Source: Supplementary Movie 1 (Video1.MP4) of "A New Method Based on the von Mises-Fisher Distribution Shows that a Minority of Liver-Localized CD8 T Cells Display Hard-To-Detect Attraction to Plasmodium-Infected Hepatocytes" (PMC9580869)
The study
The authors film T cells in the surgically exposed livers of living mice by two-photon microscopy, track them in 3D, and test statistically whether their movements are biased relative to a malaria parasite. B6 mice received activated CD8 T cells, then 1.5–2 h later Plasmodium berghei CS5M sporozoites; imaging began about 30 min to 2 h after infection.

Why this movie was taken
It appears to be the example from the dataset with no or few T cells within 40 µm of the parasite at the start (inferred from file order). On-screen labels: OT-1 T cells (specific for an epitope carried by the parasite) cyan; P14 T cells (LCMV-specific control) red; GFP-expressing parasite green. Single 3D-rendered view; stacks every 1.5 or 2 min; scale bar 70 µm; clock from 0 to about 1 h 37 min. Some frames show computer-drawn spots and track lines instead of fluorescence; the meaning of their colours (spots blue, red; lines white, green, red) is not stated.

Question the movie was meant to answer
How do the two kinds of T cell move in the liver, and does their movement have any relation to the parasite's position?

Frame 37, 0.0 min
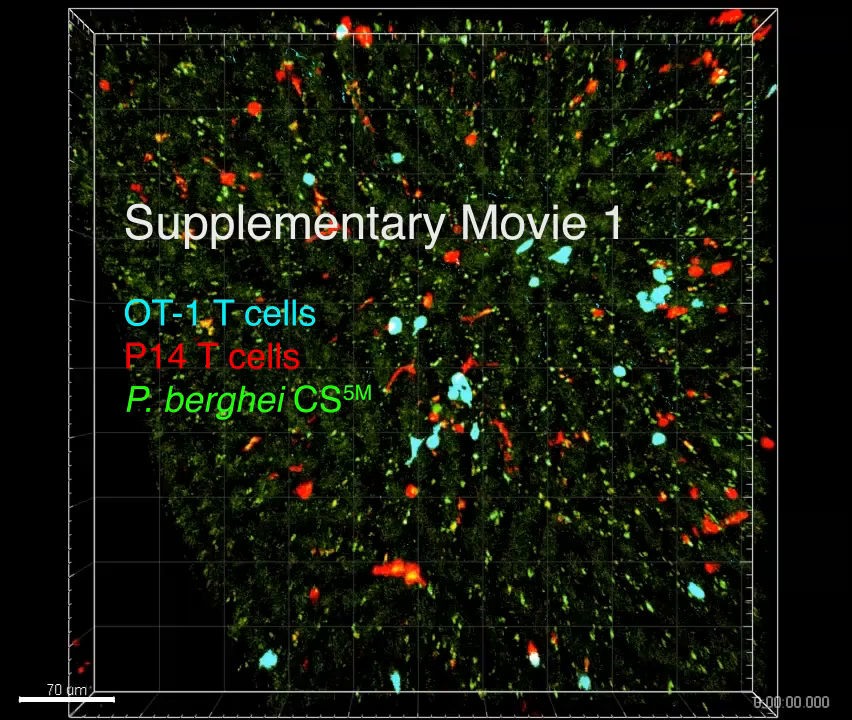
This is a living mouse liver, where hepatocyte plates are threaded by sinusoids, narrow capillaries with a fenestrated lining. In other work, activated CD8 T cells crawl along these vessels and can probe hepatocytes through the gaps, while sporozoites leave the blood and each settle inside a hepatocyte. An infected hepatocyte should display parasite peptide on MHC class I, which OT-1 cells recognise and P14 cells do not. P14 cells therefore share the same vessels and act as a control: attraction by antigen alone should bias only OT-1 cells, whereas inflammatory cues or vessel layout could steer both.

Both populations have already lodged throughout the tissue. Some cells are round, while others are stretched or tailed, suggesting crawling or squeezing along sinusoids, although one frame cannot show motion. The many small specks are probably autofluorescent granules in liver cells rather than parasites. The best parasite candidate is a compact, rounded GFP body with a tight OT-1 group and several single OT-1 cells around it, plus a few P14-labelled objects. Several lie within about 40 µm in projection, so the "few nearby" starting condition is doubtful unless depth separates them. Another OT-1 group sits far away, so clustering alone does not prove parasite recognition.

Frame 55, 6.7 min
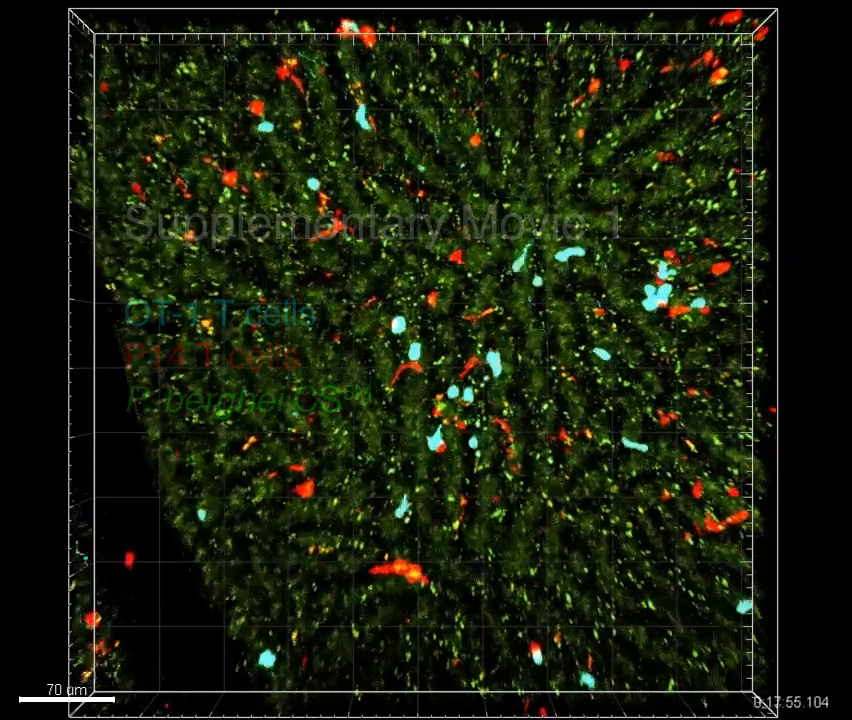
Over about 18 min on the movie's clock, the OT-1 cells near the candidate parasite patrol individually instead of converging. Their tight group loosens: two cells remain beside the GFP body while another moves off, and a tailed OT-1 cell leaves in the opposite direction, about 45 µm in projection. Another OT-1 cell approaches to roughly 40 µm, then stalls and backs up slightly. Nearby P14-labelled bodies stay put, so tissue drift cannot explain these paths.

The starting group was therefore at least partly a temporary crowd, although the cells that stay could be engaging antigen. One P14 cell appears to crawl toward the parasite and stop against an OT-1 cell, so approach alone does not show recognition. Shared sinusoid routes are a likely explanation.

Far away, OT-1 cells elongate and relocate, probably using actin-driven crawling along vessels, while the distant OT-1 group persists without an obvious parasite. Many P14-labelled bodies hardly move; these may be arrested T cells or, where they also give GFP-channel signal, autofluorescent liver cells.

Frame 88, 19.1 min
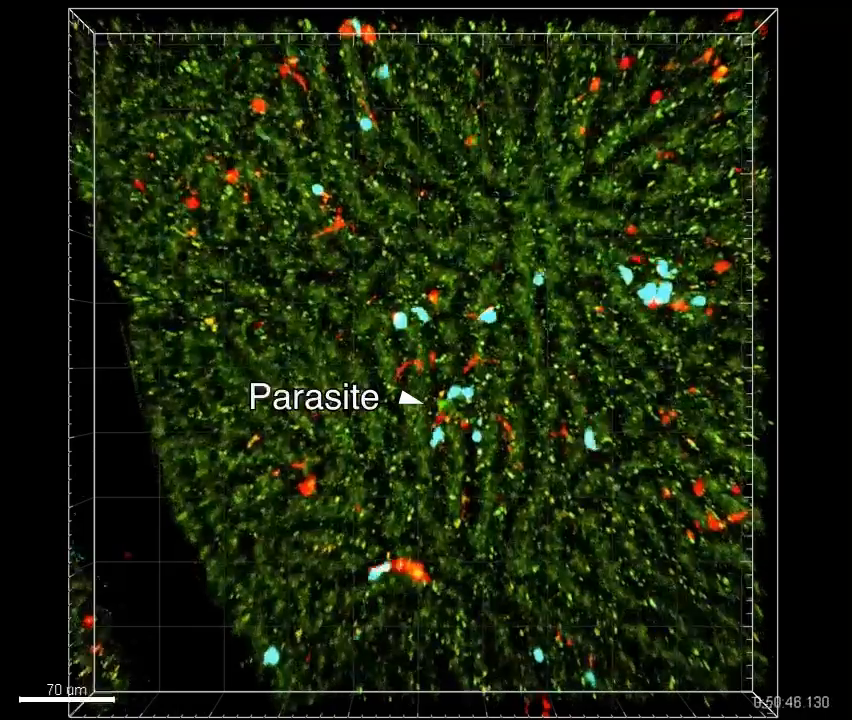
The OT-1 cells now split into two behaviours: a small set stays beside the parasite while others crawl past or away. The label confirms that the candidate GFP body is the parasite, and it holds its place as if settled, probably inside a hepatocyte. Over about 33 min, the adjacent OT-1 pair and two singles all stay within roughly 40 µm in projection, which fits antigen-driven arrest or simply lodging in a vessel.

Recruitment is not evident. Two OT-1 cells just outside that zone retreat; one of them meets an OT-1 cell that has crawled about 45 µm the other way, and the two stop together nearly 80 µm from the parasite. The tailed cell keeps leaving until it overlaps a large P14-labelled body and crawls along it. One distant cell comes closer, then turns and runs alongside without closing further. Another pauses, then crawls about 40 µm to the edge of the distant OT-1 group, so clusters can gain cells without a visible parasite.

P14 cells trade places at the parasite: one beside it leaves, ending about 35 µm away, while the P14 cell that had stopped against an OT-1 single moves on and reaches the parasite in projection. Close approach therefore needs no cognate antigen. Most other P14-labelled bodies remain fixed.

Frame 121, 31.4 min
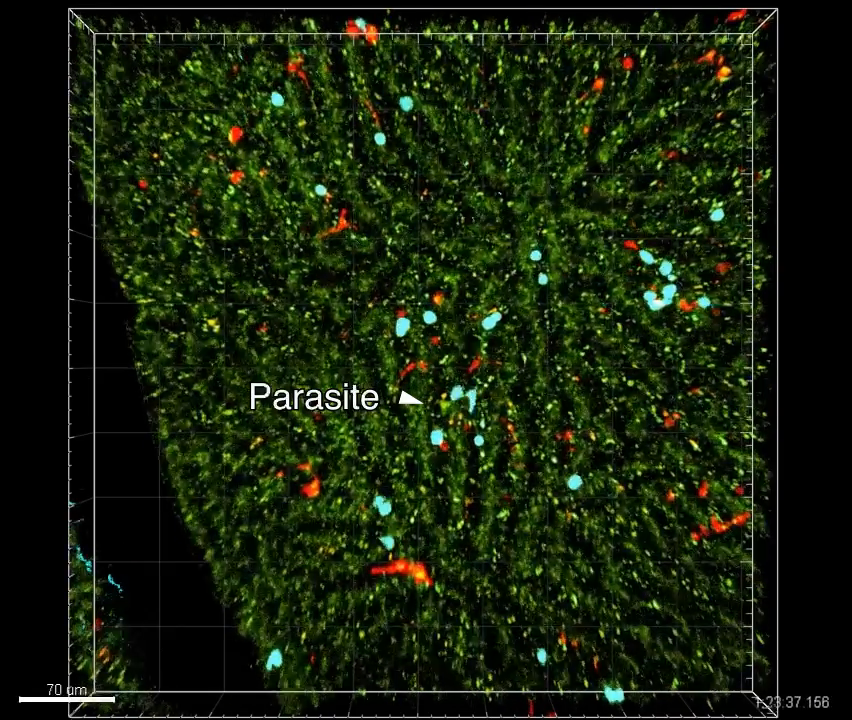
Around the parasite, the OT-1 cells hold position but keep working. Over this 33 min on the clock, the adjacent pair and both singles remain, and one of the pair stretches out a process, so it is arrested rather than inert. That fits sustained contact with antigen, although no calcium or killing readout shows recognition.

Elsewhere, OT-1 cells crawl in bouts and can reverse. The tailed cell that had left the parasite turns at the far end of the large P14-labelled body and heads back, with a second OT-1 cell coming up behind it, probably along a shared sinusoid. The leader closes about 45 µm in projection in the first half, then stalls just over 80 µm away, which weakens the case for steady chemotaxis. Another crawls sideways, keeping its distance from the parasite, then rounds up and stops.

The P14 cell that had reached the parasite turns back within minutes and halts against an OT-1 single, about 30 µm away; the P14 cell that left earlier moves on and stops about 50 µm out. A distant P14 cell also crawls some 25 µm and slows, so stop-and-go movement needs no cognate antigen. The distant OT-1 group loosens but persists.

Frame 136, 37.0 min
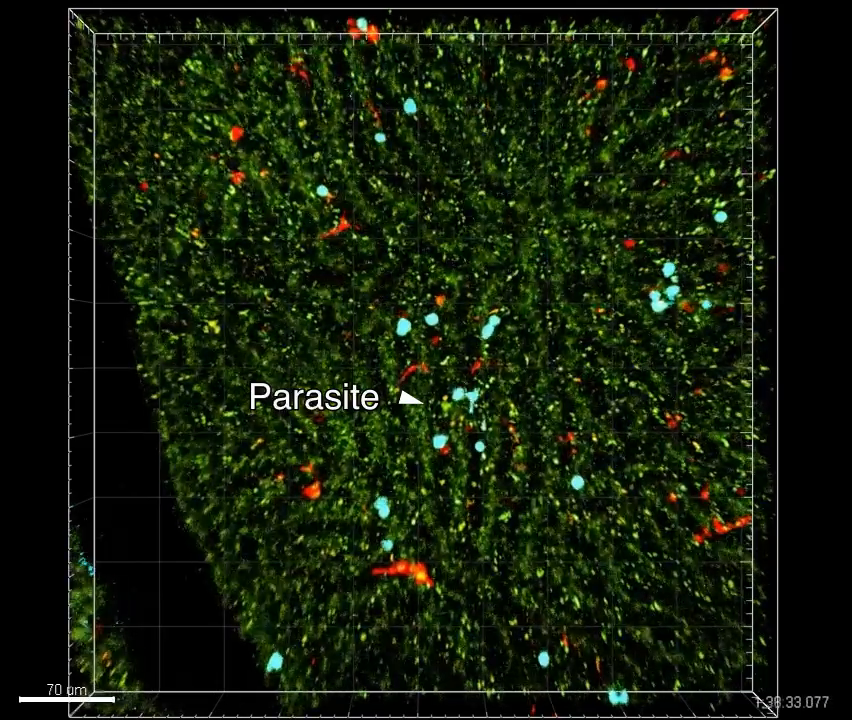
The OT-1 cells are now mostly arrested throughout the tissue, not only beside the parasite. Over about 15 min on the clock, the adjacent pair and both nearby singles keep their places, and the irregular member of the pair still reworks its processes, as an adherent, living cell would. No new OT-1 cell joins them. The two cells that had moved in file stay stalled, the leader still just over 80 µm away, and one OT-1 cell in a nearby pair merely stretches a few micrometres toward the parasite.

This widespread pause weakens the case that arrest near the parasite is antigen-specific; long stops may be common in these sinusoids. Most P14-labelled bodies also remain fixed.

Several distant OT-1 cells vanish, including two neighbours that go one after the other and one cell at the edge of the distant group. Some fade first while others shrink, so they more likely leave the imaged depth than die; release into blood is possible. The rest of that group persists.

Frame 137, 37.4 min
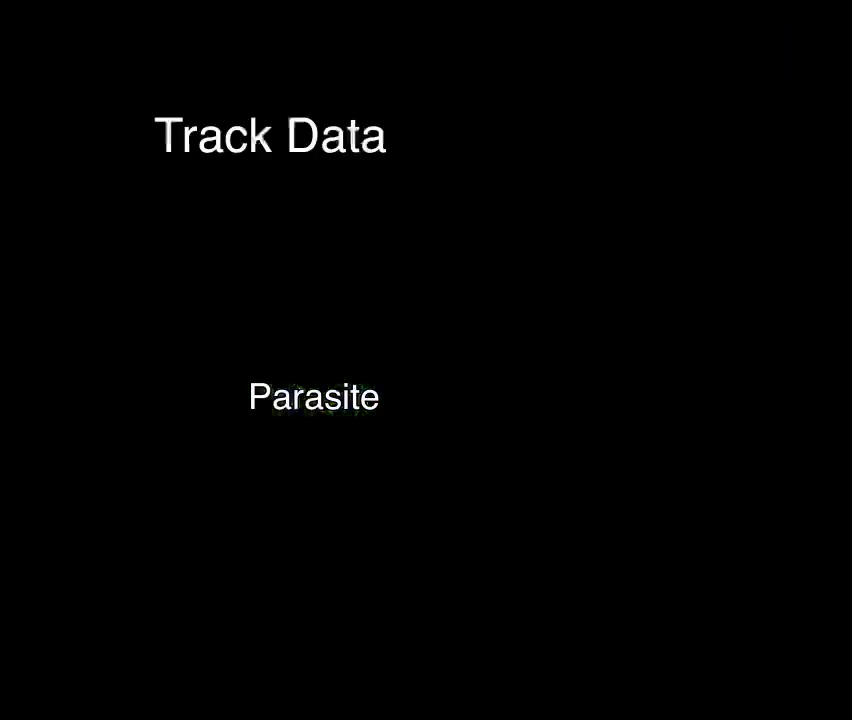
The liver's T cells cannot be followed here, because the fluorescence sequence has given way to a "Track Data" title. The blank field says nothing about T cells leaving or the parasite dying. In the last image, at about 1 h 38 min on the movie's clock, the OT-1 pair and both nearby singles were still beside the parasite, with no sign of late recruitment.

The tracks that follow probably replay the same cells and period, so they would not be a second experiment. Since tracking was done in 3D, they could help show whether apparent neighbours really share a depth with the parasite, and whether the OT-1 cells' crawling bouts point toward it more often than P14 bouts do. Tracks alone cannot separate antigen-driven arrest from lodging in a sinusoid, and fixed P14-labelled bodies that are not T cells could make the control look falsely immobile if they were tracked.

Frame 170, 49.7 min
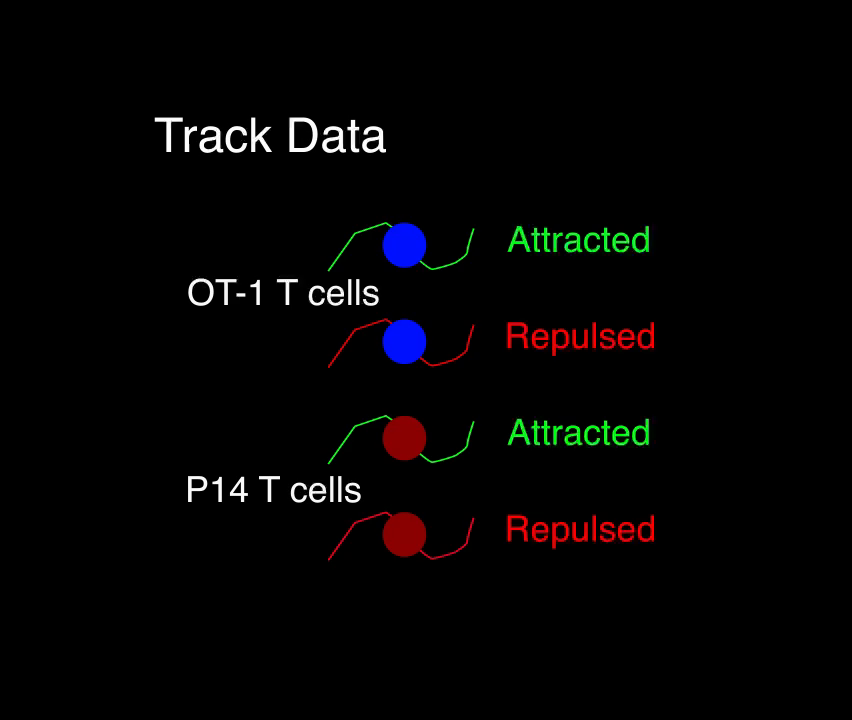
No new T-cell behaviour is visible here, because this is a key to the tracks and no tissue is shown. It settles what was unstated before: OT-1 and P14 cells are drawn as different spots, and a cell's track is marked according to whether it was judged attracted to or repulsed by the parasite. Unmarked tracks, if they appear, are probably cells with no detectable bias.

Either label describes direction of travel, not mechanism. An "attracted" cell might follow a chemokine gradient, or simply crawl down a sinusoid that leads toward the infected hepatocyte; a "repulsed" cell need not sense any repellent. Among many wandering cells, some should look biased by chance. The key allows both labels for P14 cells, which cannot recognise the parasite epitope, so antigen-driven guidance would need an excess of attracted OT-1 cells over P14. The arrested OT-1 cells beside the parasite could show little directional bias even if they have recognised antigen.

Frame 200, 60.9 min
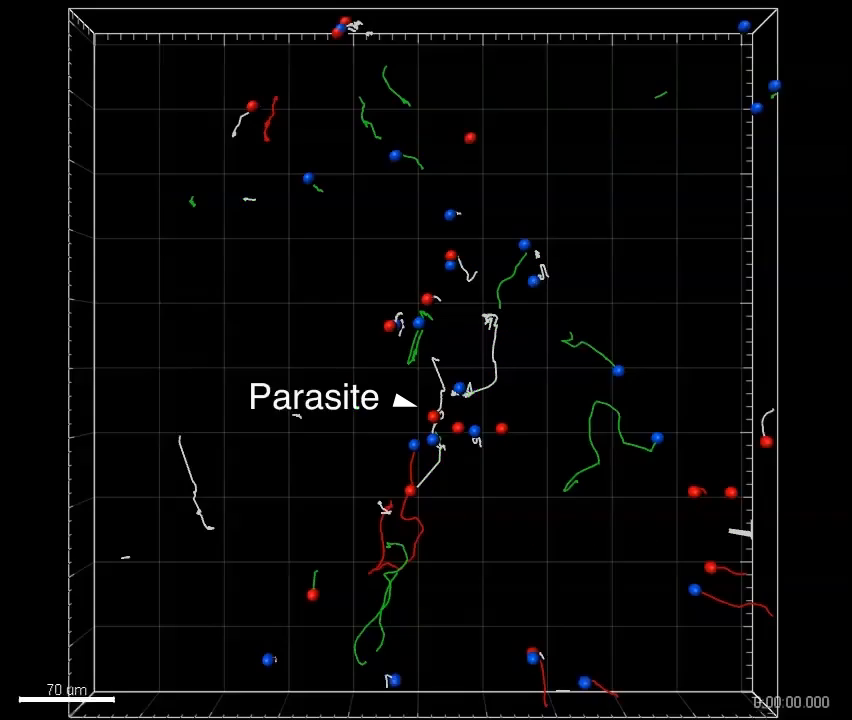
The OT-1 cells show distant approach more clearly than recruitment into contact. The clock is back at zero, so these paths summarise the same period. Several tracks marked attracted begin at OT-1 cells, including two that start about 135–165 µm from the parasite, off to one side, and end still 100–115 µm away in projection. One nearer OT-1 track doubles back on itself, so "attracted" does not mean a cell arrived and stayed. Around the parasite most tracks are unmarked: short tangles fit confined or arrested cells, while longer ones run past or away from it.

Vessel layout remains a strong explanation. An OT-1 cell starting beside the parasite has a long track marked repulsed, and it runs into the same corridor where two intertwined attracted tracks lie, as expected if cells use one sinusoid in both directions.

P14 cells carry both labels too, although the attracted tracks with a visible starting cell look mostly OT-1. That hints at an antigen-linked or OT-1-specific bias, but many tracks lack a starting cell, so I would not count them yet. The large fixed P14-labelled body and the distant OT-1 group carry no spots, so the tracks cover only part of what the fluorescence showed.

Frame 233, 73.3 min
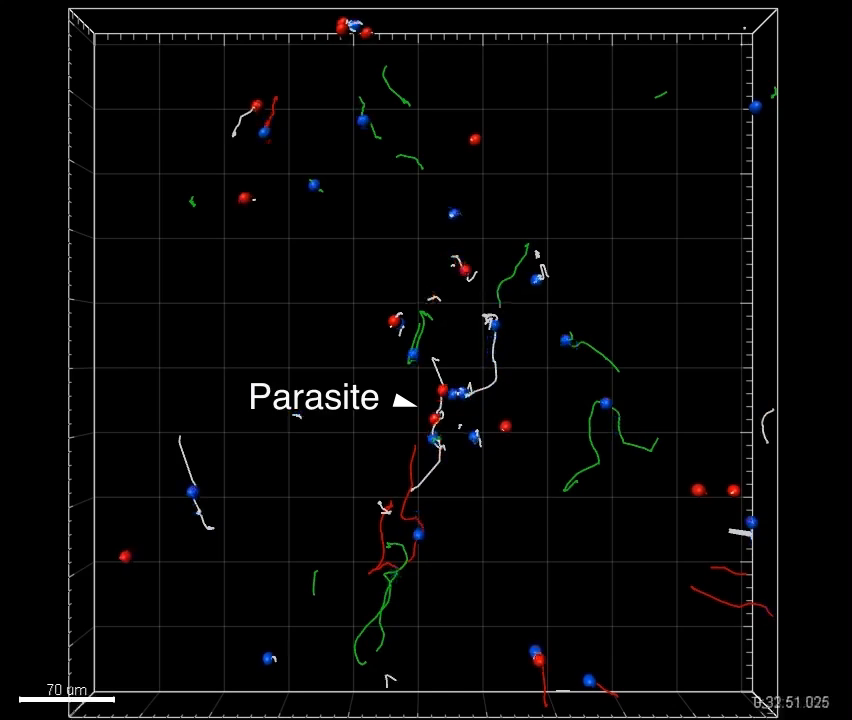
T cells of both kinds are crawling toward and away from the parasite at once, as expected if they share sinusoids. Over about 33 min on the clock, an OT-1 cell beside the parasite retreats some 65 µm, fast and then slower, while another climbs about 60 µm the opposite way along the neighbouring corridor in roughly 10 min before its track ends.

Other attracted OT-1 cells do close in, but none arrives. Two distant ones gain about 30–40 µm and remain over 100 µm away, and a nearer one gains about 20 µm within 6 min, then stalls about 40 µm out. Another closes from about 135 to 85 µm, where its track ends short of an OT-1 cell that has come the other way from the parasite-side group. That departing cell is left unmarked, so leaving the parasite does not always count as repulsion.

P14 cells also travel here: one probably crawls some 50 µm up to the parasite as another moves on ahead, so approach needs no cognate antigen. Neither path is marked, so the test did not score this approach as attraction.

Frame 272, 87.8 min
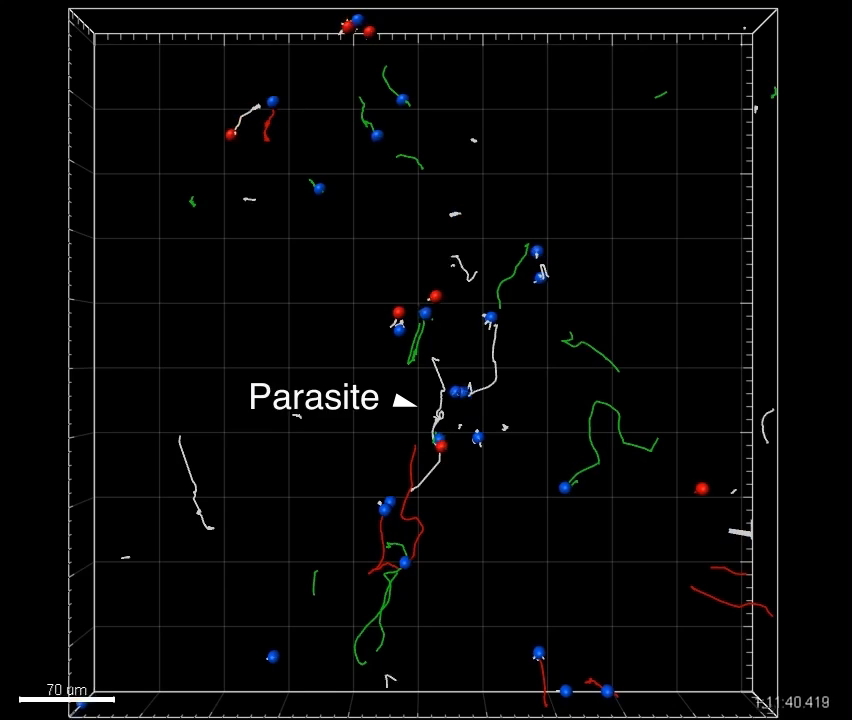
The OT-1 cells reverse direction inside the tissue, so their "attracted" and "repulsed" labels describe a whole path, not a fixed response to the parasite. Over about 39 min on the clock, the repulsed OT-1 cell reaches the far end of its corridor, turns, and crawls back some 50 µm, stopping beside an OT-1 cell still roughly 80 µm from the parasite. An attracted OT-1 cell climbs about 80 µm up the overlapping path in some 31 min, supporting two-way traffic in a sinusoid. The nearer attracted cell now backs off nearly 30 µm, so it ends no closer than it began, and another mostly crawls sideways, gaining only about 15 µm.

The OT-1 pair and both singles stay beside the parasite. One of those singles carries a small attracted track although it has moved only a few micrometres, so the label can also fall on a nearly arrested cell. One P14 cell moves about 25 µm away, pauses, then is no longer tracked; another reaches the parasite in projection, turns back, and halts against an OT-1 single, so stopping here needs no cognate antigen. Many fixed P14 tracks end, probably through lost tracking or depth rather than death.

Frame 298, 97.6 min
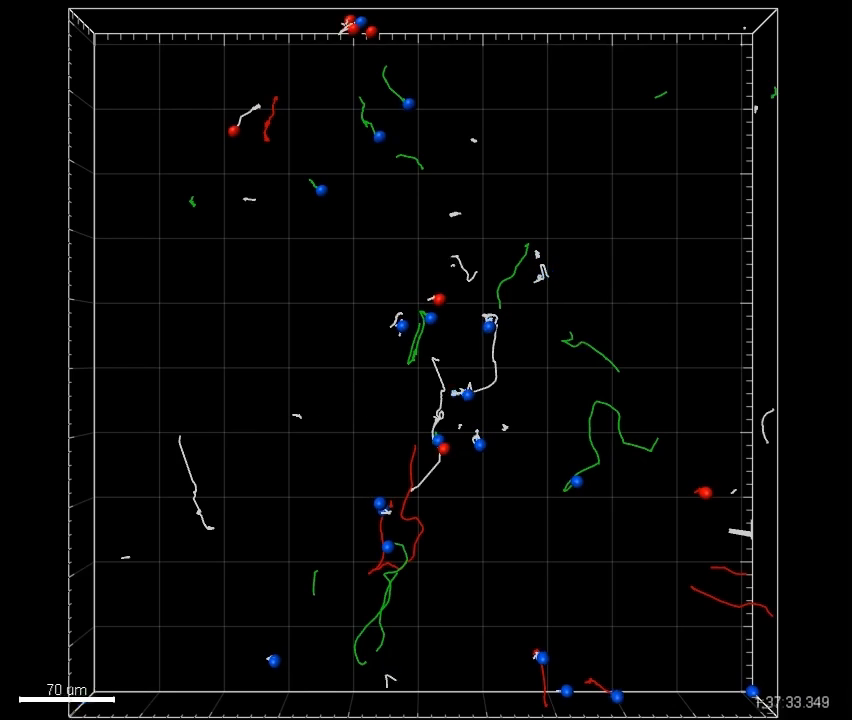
The liver's T cells settle into near-standstill over these last 26 min on the clock, with no late recruitment to the parasite. OT-1 and P14 spots both slow. Two attracted OT-1 cells make a final short move and stop. One rounds the end of its corridor path within about 9 min and gains roughly 10 µm, but halts about 100 µm away in projection. The other turns back along its own path by some 10 µm, away from the parasite. So net approach here did not lead to contact, which fits stop-and-go sinusoidal crawling as well as weak guidance. Over the whole replay I count about a dozen attracted and four repulsed OT-1 tracks against three and two for P14, too few to separate the two kinds.

Beside the parasite, both OT-1 singles hold position and the P14 cell stays against one of them, so lodging still needs no cognate antigen. One of the OT-1 pair lacks a spot at the end, but the fluorescence at this clock time showed both cells, so tracking was lost. The other disappearances, including an OT-1 pair farther off, likewise do not show death or departure.

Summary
Activated T cells lodge in the liver and move in bouts, probably along sinusoids. OT-1 cells can recognise parasite peptide on an infected hepatocyte, whereas P14 cells cannot. At 0 min on the movie's clock, several OT-1 cells already surround the parasite in projection, so the "few nearby" start is doubtful unless depth separates them. By about 18 min that group loosens: two cells stay beside the parasite and others leave. The pair and two nearby single OT-1 cells hold position to the last image at about 1 h 38 min, one reworking its processes, which fits either antigen engagement or lodging.

The track replay covers the same period. By 33 min, one OT-1 cell has retreated about 65 µm from the parasite while another has climbed a neighbouring corridor toward it. By about 1 h 12 min, the first has reversed. Two P14 cells trade places at the parasite between about 20 and 50 min, and neither stays. Movement nearly stops by 1 h 38 min, without late recruitment. The parasite stays put and keeps its GFP signal; no killing is shown.

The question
The movie answers partly. Both kinds of T cell crawl and stop (0:33 and 1:38 track frames), though many P14-labelled bodies never move and some may be autofluorescent liver cells. About a dozen OT-1 tracks are marked attracted and four repulsed, against three and two for P14, so the authors' test detects approach but these counts cannot separate the two kinds. Attracted cells that travel end well short of the parasite, one no closer than it began, and an OT-1 single that hardly moves is also marked attracted. One P14 cell reaches the parasite, turns back and stops against that OT-1 single. In earlier work with another rodent malaria, non-specific CD8 T cells also joined clusters around infected hepatocytes (PMC6764016). Prolonged OT-1 residence near the parasite is the clearest relation, yet it began before filming. A modest OT-1 bias is possible; antigen-driven recruitment is not shown. One parasite, projected views and incomplete tracking cannot exclude vessel layout or chance.

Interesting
1. OT-1 cells reverse and share overlapping paths on one side of the parasite (0:33 to 1:38). This probably reflects crawling both ways within a sinusoid, so vessel geometry could create apparent attraction or repulsion. I am confident of the reversals, less so of a shared vessel. In other work, liver vessel layout and blood flow explained much of how CD8 T cells move (PMC10556561). Labelling sinusoids and comparing tracks with simulated walks confined to them would test it.

2. A distant OT-1 group persists without an obvious parasite. It gains one cell, which later fades from view, and carries no spots in the replay. It could mark a hidden or dead parasite, an antigen-bearing Kupffer cell, or adhesion between T cells. The cause is uncertain. Deeper stacks, a Kupffer-cell marker and uninfected livers would help.

3. T cells slow across the tissue late on, not only near the parasite: the share of tracked OT-1 steps faster than 1 µm per minute falls from about a quarter to two-fifths in the first half hour to about 3% at the end, and P14 cells slow too. The companion movie shows no such slowing over about 74 min, so it is not inevitable. Spreading inflammatory or adhesive signals could explain this, as could failing blood flow or light damage. My confidence in any cause is low. Flow tracers, uninfected controls, lower laser exposure and LFA-1 blockade could separate these.

